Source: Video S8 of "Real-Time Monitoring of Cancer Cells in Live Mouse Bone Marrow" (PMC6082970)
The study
The authors set up two-photon imaging windows in living, anaesthetised mice, one over the skull (calvarial) bone marrow and one over a transplanted piece of femur, to film cancer cells and host cells in the marrow.

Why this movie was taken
It is one of a series filmed at different times after intravenous injection of the chemotherapy drug gemcitabine; this one is at 24 h. The matching figure uses the calvarial window, with CX3CR1-GFP host cells (green; monocytes and macrophages) and MCF7-RFP human breast cancer cells (red). The caption does not restate these labels, and the paper does not say what the yellow signal is. Single panel; the printed clock runs from 0 to about 58 min over 60 frames, roughly one per minute. Stacks were 30–50 µm deep in 1 µm steps. Scale bar 50 µm.

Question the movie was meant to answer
What do the labelled cells in the marrow look like, and how do they behave, one day after gemcitabine?

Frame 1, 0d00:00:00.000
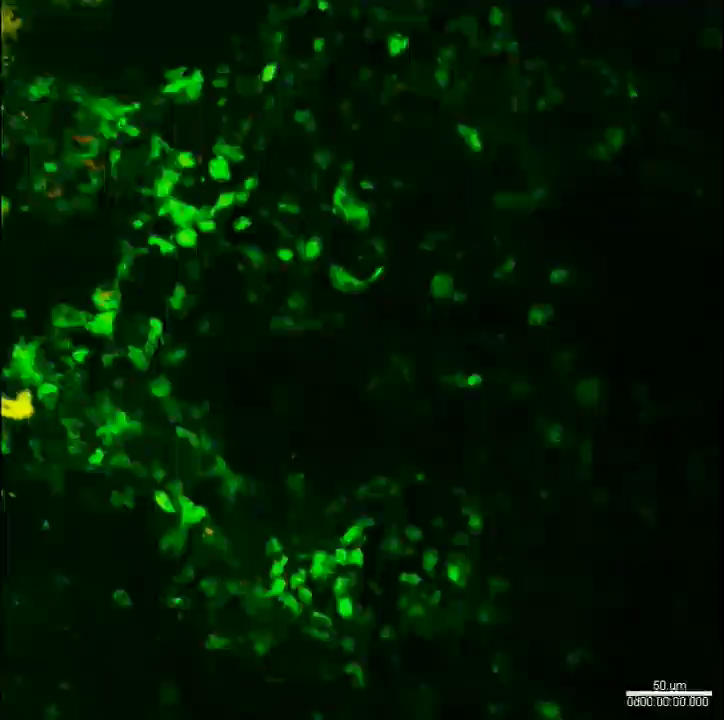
Marrow fills the cavities of the skull bone, where blood-forming cells, stroma and thin-walled sinusoids sit close together. Monocytes mature here from dividing progenitors and leave through the sinusoids, while resident macrophages stay and engulf dying cells. CX3CR1-GFP, if the matching figure's labels apply, marks both, and RFP marks implanted MCF7 breast cancer cells. Gemcitabine is a nucleoside analogue that stalls DNA synthesis, so it hits cycling tumour cells and, as known from other work, marrow progenitors too. The hour ahead tests what survives a day later and whether the myeloid cells patrol, gather or feed.

At this point the myeloid population is still plentiful. Compact bodies about 10 µm across, probably monocytes, mix with larger irregular or branched cells that look more like macrophages. They crowd into cords and clusters around GFP-poor spaces, which could be vessels, bone or unlabelled marrow; one cell curves as a crescent, as if wrapped around something unlabelled. RFP-like signal is scarce: a few slivers smaller than an intact MCF7 cell, lying among or overlapping GFP cells. They could be tumour debris, perhaps engulfed, or autofluorescence. The bright patch with signal in both channels remains unidentified. Without a pre-drug view, tumour loss cannot be attributed to gemcitabine.

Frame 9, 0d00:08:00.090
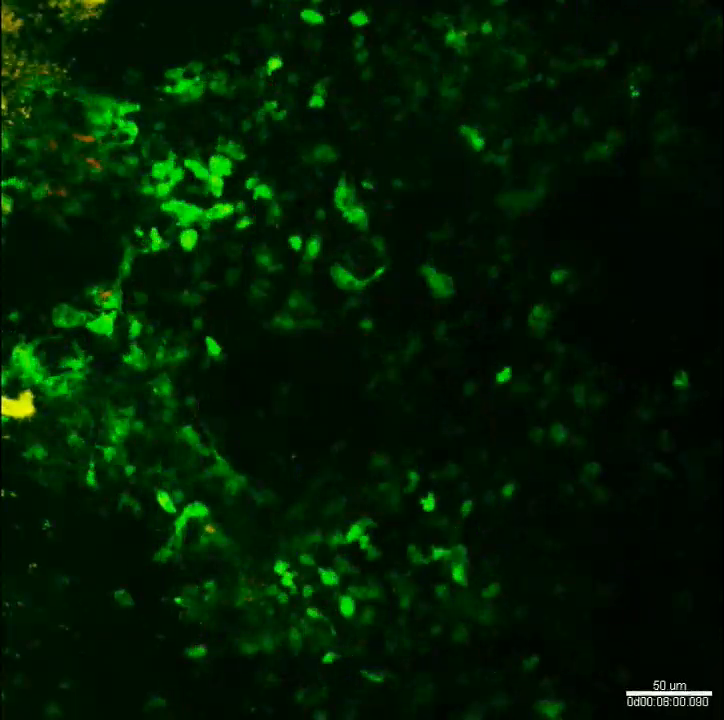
The myeloid population separates by behaviour into crawlers and residents, which supports the earlier split by shape. Many compact cells crawl. One isolated cell beside the GFP-poor space advances about 17 µm in 8 minutes, roughly 2 µm/min, far too slow for free blood flow and consistent with amoeboid, actin-driven migration. Neighbours in the clusters shift in different directions, and the lower cluster loosens. They show no shared target, so this looks more like local patrolling than a swarm, although cells can also leave the imaged depth.

The larger cells, including the crescent and several branched ones, hold their positions, as resident macrophages would. A small cell moves up against a large rounded one, so the two together look like a single pear-shaped body; this is contact or overlap, not one cell stretching.

The RFP-like slivers barely move while GFP cells pass nearby, and one stays with the same stationary GFP cell. That fits debris held by a macrophage or fixed autofluorescence better than migrating tumour cells; no uptake is seen. The speckled two-channel signal expanding at the field corner is unidentified and may reflect a depth shift.

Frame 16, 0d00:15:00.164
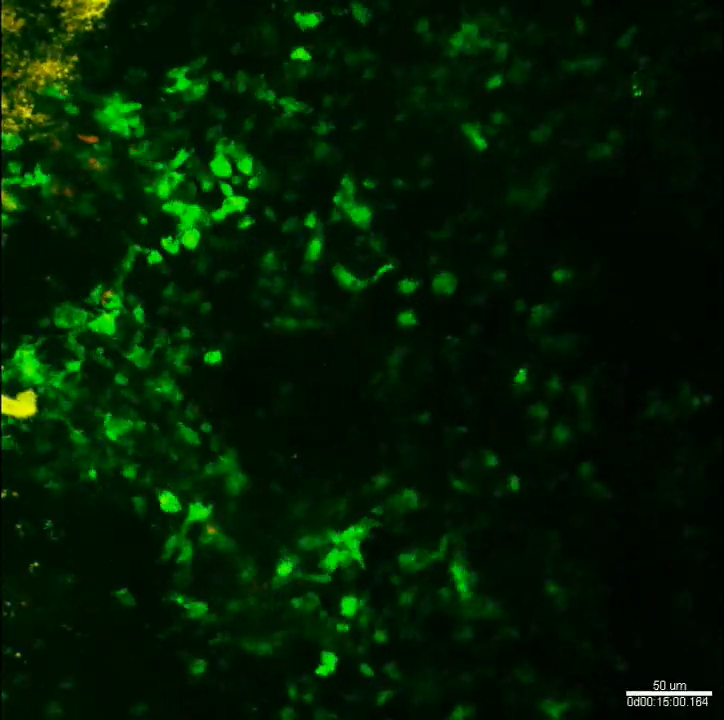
The compact myeloid cells keep crawling, but they stop and start. One near the upper cluster covers about 16 µm in 7 minutes, matching the earlier pace, while a cell beside the GFP-poor space shortens and rounds up almost in place, as if pausing between bouts of actin-driven movement. The small cell that had come up against the large rounded one works its way around it, with brief gaps and renewed contact, then parts from it and heads toward the crescent after about 4 minutes. The rounded cell stays put and nothing visibly passes between them, so this looks like a crawler sampling a resident surface.

Late in the interval, the loosened lower cluster compacts into a contiguous, branched mass. That could be brief contact or the start of gathering, though a depth shift could also bring cells into overlap.

The macrophage-like cell with the RFP-like speck keeps its place and its long process, whose tip compact cells approach. The speck and the free slivers persist, so no rapid clearance or new uptake is evident.

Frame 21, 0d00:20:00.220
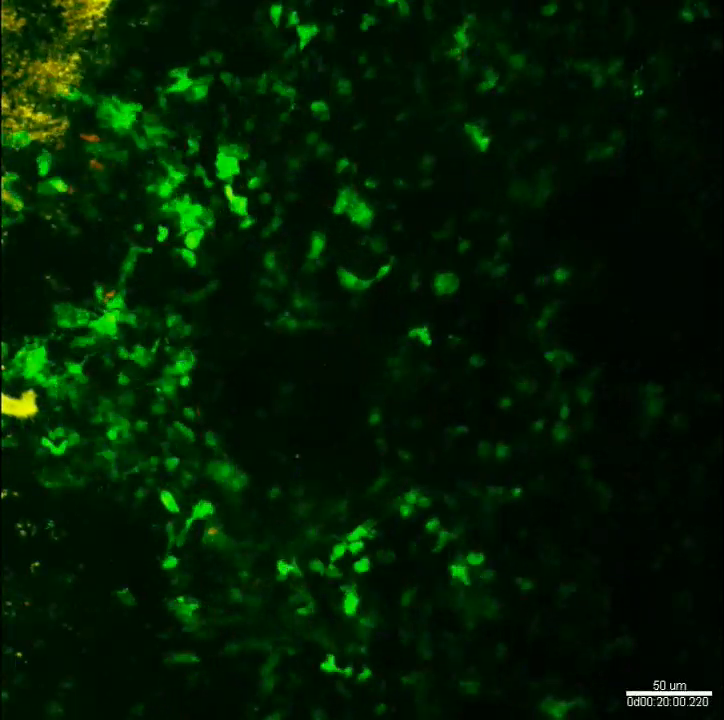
The compact myeloid cells make short-lived contacts and part again, which argues against swarming. The branched mass in the lower cluster breaks back into separate bodies within about 4 minutes, so its compaction was a brief encounter or overlap in depth, not the start of stable gathering. Likewise, small cells line up beside the tip of the speck-bearing macrophage's long process, then draw back toward the upper cluster, leaving the process extended and unchanged. They may be sampling surface or chemokine cues, but no transfer is visible.

Two pairs near the crescent also come apart. In one, a compact cell leaves its neighbour and crawls to a larger branched body nearby. In the other, off the crescent's tip, the cells come closest early on, then one shrinks and fades almost in place while its partner crawls on alone. The fading cell has probably left the imaged depth; the two were already separating, so it was not engulfed.

In the upper cluster, one cell briefly looks ring-like, then elongates and gains a small two-channel spot. That could be cargo, but overlap or autofluorescence is equally possible. The older RFP-like speck and slivers persist beside stationary macrophage-like cells, so clearance remains undetected.

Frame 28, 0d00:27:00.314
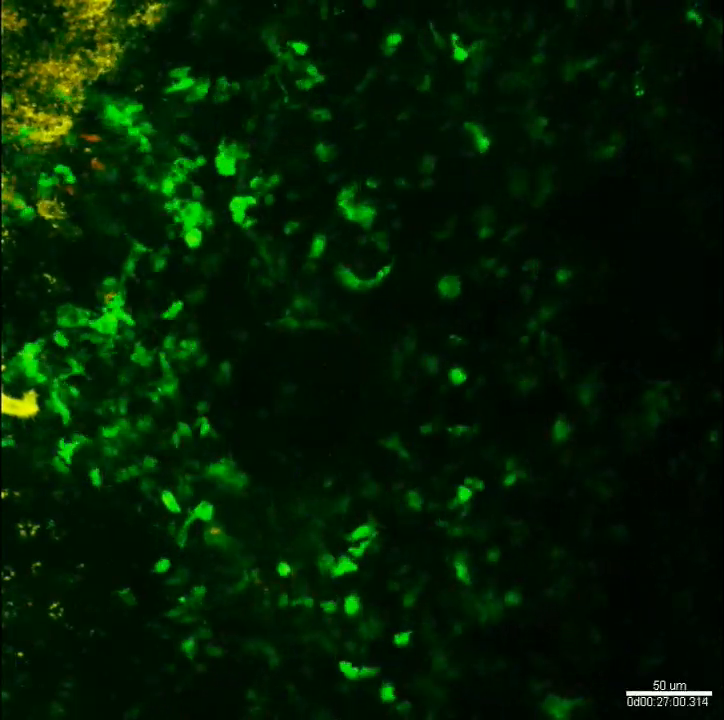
The compact myeloid cells are now covering real distance through the marrow. One leaves the lower edge of the upper cluster and crosses the GFP-poor gap toward the group around the speck-bearing macrophage, travelling about 32 µm in 7 minutes. Another, on the far side of the central GFP-poor space, moves about as far, then slows and rounds up. At roughly 4–5 µm/min they outpace the earlier crawlers but remain far below blood flow, consistent with amoeboid migration. Their different headings still argue against a shared attractant.

The crescent and speck-bearing macrophage stay anchored. A rounded GFP lobe becomes clearer beside the speck, perhaps macrophage membrane or an overlapping cell; no engulfment sequence is seen. The two-channel spot in the upper cluster disappears within minutes while its host region remains, weakening the cargo reading.

A patchy two-channel body appears near the corner patch as that patch spreads, so a depth shift is more likely than arriving tumour cells. The RFP-like slivers persist.

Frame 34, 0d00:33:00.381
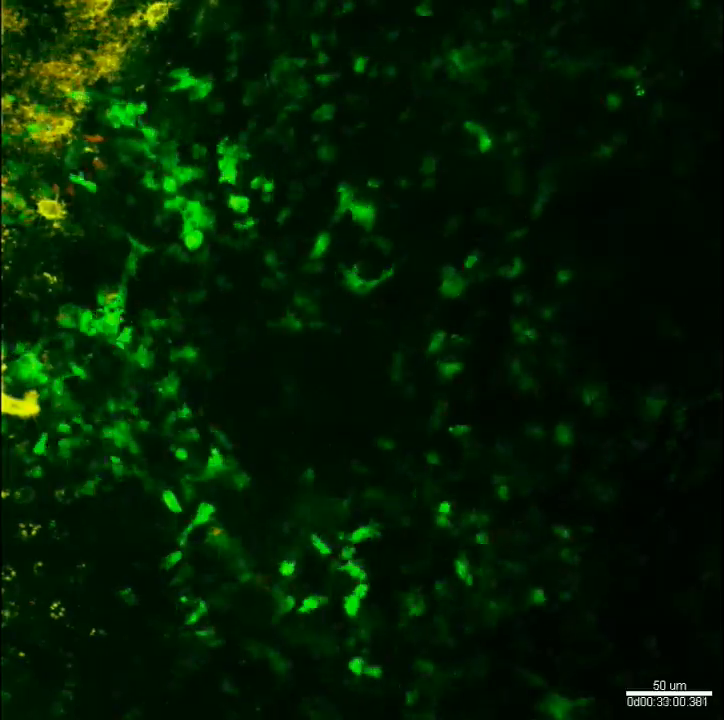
A crawling myeloid cell now reaches a resident one, but no cargo visibly changes hands. The compact cell that left the upper cluster travels another 33 µm or so, over 5 µm/min, until it abuts the speck-bearing macrophage, then follows its flank. The macrophage keeps its anchored process and its RFP-like speck. Another GFP cell stretches into a strip among the free slivers without moving or absorbing them. Crawlers therefore touch macrophages and possible debris without detectable feeding.

Beside the upper cluster, an irregular body becomes briefly ring-like, then resolves into two that draw apart. Without visible mitotic rounding or a cleavage furrow, two overlapping cells are likelier than division. Lower cells link into a chain, perhaps another of their brief contacts.

The two-channel body near the corner patch sharpens into a fixed, spiky form. This fits a stationary cell coming into focus, perhaps an osteocyte or autofluorescent macrophage, rather than a tumour cell arriving.

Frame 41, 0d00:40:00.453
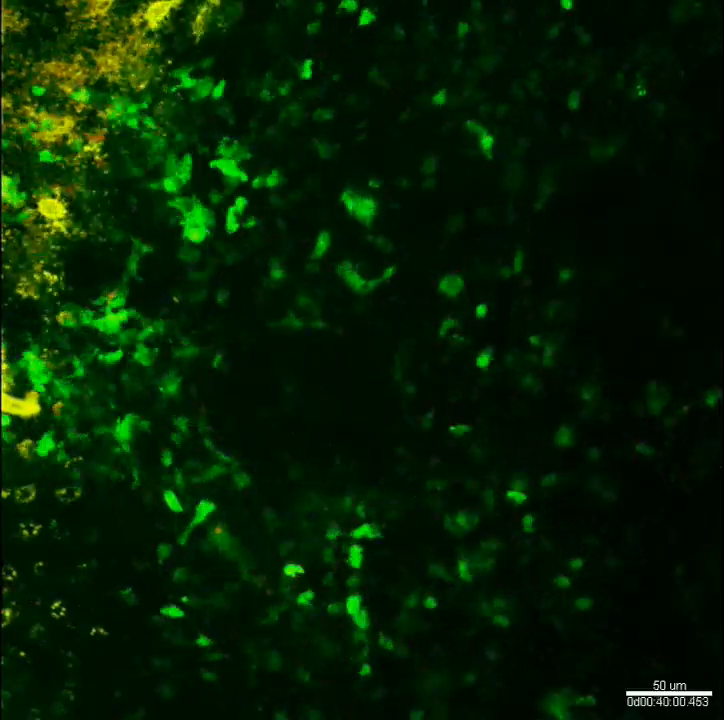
Compact myeloid cells go on contacting resident cells and moving away, without visible feeding. One crawler touches a large rounded cell beside the central GFP-poor space, stays with it for about 3 minutes, then travels on, covering about 30 µm in all at roughly 4 µm/min. The crawler along the speck-bearing macrophage appears to withdraw too; the macrophage changes outline but keeps its process and speck. Below the upper cluster, another cell elongates almost in place, perhaps probing before it moves.

The lower chain straightens into a broken file about 80 µm long and persists, so it was not merely a brief contact. Crawlers probably share a physical track there, such as a sinusoid wall or stromal strand, though none is labelled.

The spiky two-channel body shows fine radiating processes, and more hollow bodies appear nearby. Osteocytes in bone drifting into the imaged depth now look likelier than macrophages or tumour cells. Newly visible GFP cells may therefore not be recruits.

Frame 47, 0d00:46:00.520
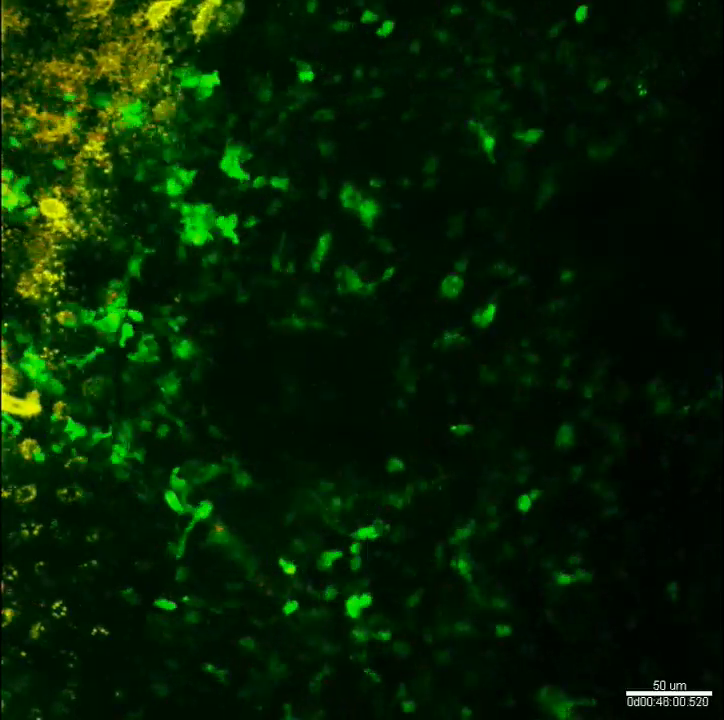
The myeloid crawlers are now lingering at the speck-bearing macrophage as well as brushing past it. One compact cell settles against its flank and stays about 4–5 minutes; the crawler that had withdrawn lies crosswise below, then turns and moves some 14 µm back until it touches or overlaps the macrophage body. Repeated visits suggest adhesive or sampling contacts. The GFP lobe around the speck looks more ring-like, as engulfed debris would, but the speck persists and neither uptake nor breakdown is visible.

Other crawlers meet each other. The one that had paused at the large rounded cell and a brighter neighbour converge and blend into a single outline for a few minutes, so their identities can no longer be told apart. The lower file breaks into scattered cells and its far end empties, so the shared-track idea weakens. In the upper cluster, an elongated cell shortens and puts out protrusions against a large neighbour.

The crescent holds its place but looks patchier, with a small cell slipping in beside it. Two-channel signal spreads over the free RFP-like slivers until they can no longer be picked out, so their disappearance is not evidence of clearance. No intact RFP-positive tumour cell is recognisable.

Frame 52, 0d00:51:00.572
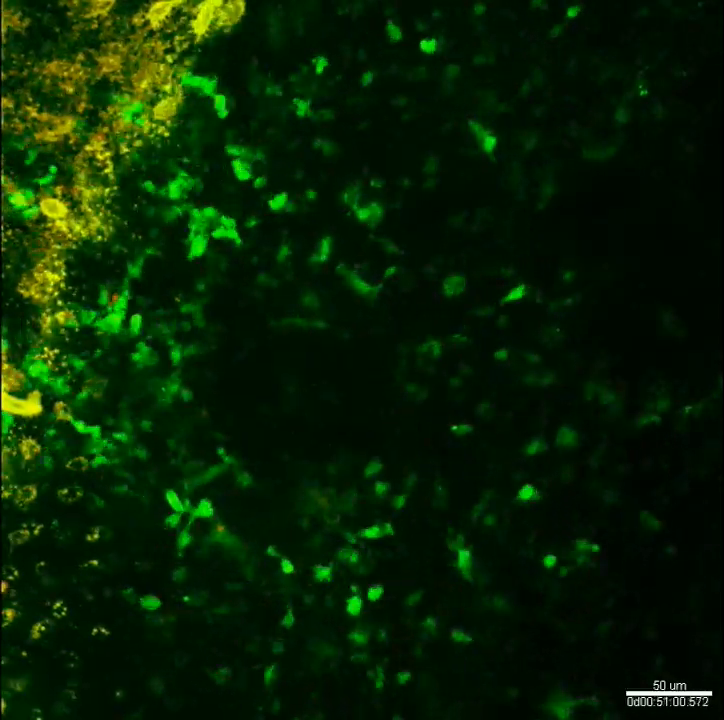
The myeloid crawlers show some local coordination this time. Two neighbouring compact cells beyond the upper cluster follow a similar heading for 5 minutes, one covering about 27 µm and the other about 17 µm, so the gap between them widens. They may share a stromal or vessel surface or a short-range cue, but cells elsewhere move independently. The two crawlers that met near the large rounded cell part in different directions: a bright one stretches out and moves some 20 µm away, while a smaller, dimmer one heads elsewhere. Which of them had paused at the rounded cell cannot be told; the rounded cell stays put.

The visitors at the speck-bearing macrophage rearrange into a single upright body along its flank. The speck now lies between a GFP lobe and the macrophage's process, so the ring around it was not a stable sign of engulfment. Near the corner patch, another GFP cell opens into a ring that remains open as the interval ends; it could enclose unlabelled material or its own nucleus, or reflect depth drift.

Below, a long process shortens and the group becomes star-shaped, either through protrusion changes or through several cells touching. No intact tumour cell appears.

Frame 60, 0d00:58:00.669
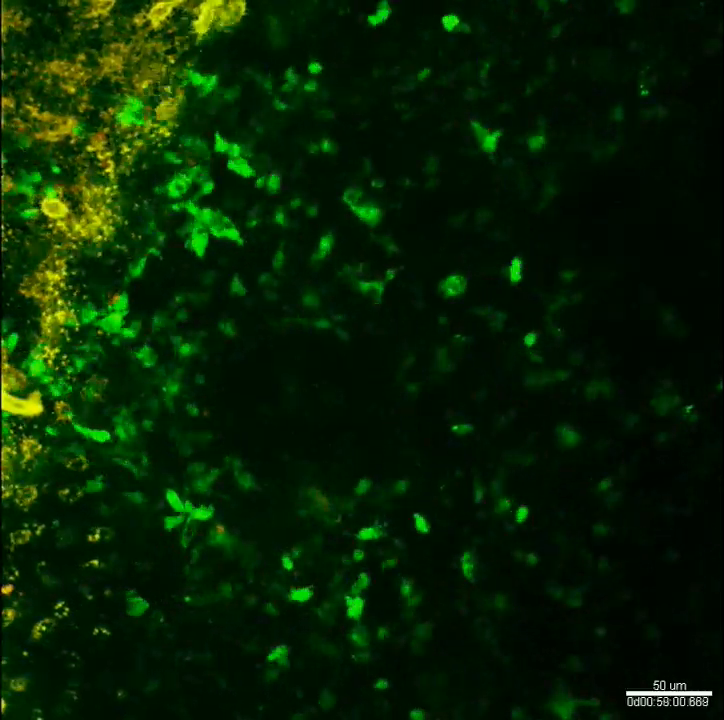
The compact myeloid cells are still crawling and joining neighbours as the hour ends. One leaves the GFP strand beside the corner patch, travels about 22 µm in 8 minutes (roughly 3 µm/min), and meets an elongated cell in the upper cluster; another closes in from the opposite side, leaving a spiky file that may reflect contact or overlap. The bright crawler beyond the large rounded cell slows and turns back after about 12 µm, fitting stop-and-start patrolling.

The upright visitor slides down the flank of the speck-bearing macrophage, separates by a narrow gap, then touches or overlaps its lower corner and remains there as a lobe. The macrophage keeps its RFP-like speck, so prolonged and renewed contact has still not led to visible clearance. Its long process now looks detached from the body, through retraction, thinning or depth drift. The crescent becomes short and branched, through remodelling or depth drift, which weakens the idea that it wraps a fixed object. The GFP ring near the corner patch stays open for several more minutes, then fills in.

One day after gemcitabine, motile and stationary myeloid cells persist with no recognisable intact tumour cell. Without pre-drug or untreated views of this marrow, neither finding can be credited to the drug.

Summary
Bone marrow makes monocytes and keeps resident macrophages, which clear dying cells. If the matching figure's labels apply, CX3CR1-GFP marks both.

Through the hour, the myeloid cells behaved in two broad ways. Compact, monocyte-like cells crawled in bouts, at about 2 µm/min in the first 8 minutes and over 5 µm/min by 33 minutes. That pace fits amoeboid migration rather than blood flow. They paused, turned and made short contacts with residents and with each other. The lower cluster compacted by 15 minutes and separated by 20; a later file formed by 40 and scattered by 46. Two neighbours shared a heading at 46–51 minutes, but no general swarm formed.

Larger, macrophage-like cells mostly held position while changing outline. One kept its RFP-like speck throughout despite visits from crawlers between about 30 and 59 minutes, including one crawler that withdrew and came back. The crescent became short and branched by the end. Unidentified two-channel structures spread inward from one edge, probably through depth drift, and covered the free slivers by about 46 minutes, so some cell appearances and losses may not be real.

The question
The movie answers partly. It shows that many GFP-positive myeloid cells are present and motile one day after gemcitabine, mixed with stationary, macrophage-like cells (compare 0, 15, 33, 46 and 59 minutes). Contacts are common, but I saw no engulfment, clearance or sustained swarm.

The 1 h and 144 h movies of the series show different fields, so they only give context. GFP-positive area is about 7% of the field here, about 8% at 1 h and over 25% at 144 h. A dip and rebound would be plausible: another drug, cyclophosphamide, depletes marrow monocytes by day 2, with recovery above baseline by day 7 (PMC13232731). One field per time cannot show it.

For the tumour, the answer is weak. RFP-like signal is limited to small slivers and specks, with no recognisable intact MCF7 cell. Similar pieces are more numerous at 1 h and still present at 144 h. At 1 h they stay put while crawlers touch them, so this behaviour is not special to day one. They could be debris or autofluorescence, and tumour cells may lie outside the imaged volume. The two-channel signal cannot be assigned. Without the same marrow before the drug, or untreated marrow, neither myeloid behaviour nor tumour scarcity can be attributed to gemcitabine.

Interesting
1. One macrophage-like cell keeps an RFP-like speck for 59 minutes while crawlers visit and return. It could hold slowly degraded tumour debris, or attract monocytes. The persistence is clear; cargo and attraction are guesses. Spectral imaging, a lysosomal dye and contact rates compared with speck-free macrophages would test this.

2. The central space stays GFP-poor, and crawlers often travel beside it. It may be a sinusoid, bone or unlabelled marrow whose surface guides them. The emptiness is clear, guidance is uncertain. A vessel dye, second-harmonic imaging of bone collagen and three-dimensional tracking would separate these.

3. The two-channel structures include a fixed, spiky body (sharp from about 33 minutes to the end) and small hollow or granular bodies that become numerous. They may be osteocytes, autofluorescent cells or dying tissue. Their fixed positions favour resident structures entering focus, and two-channel bodies also lie at the field edge at 144 h, but identity is uncertain. Drift-corrected stacks, emission spectra, osteocyte and death markers, and unlabelled or untreated mice would help.

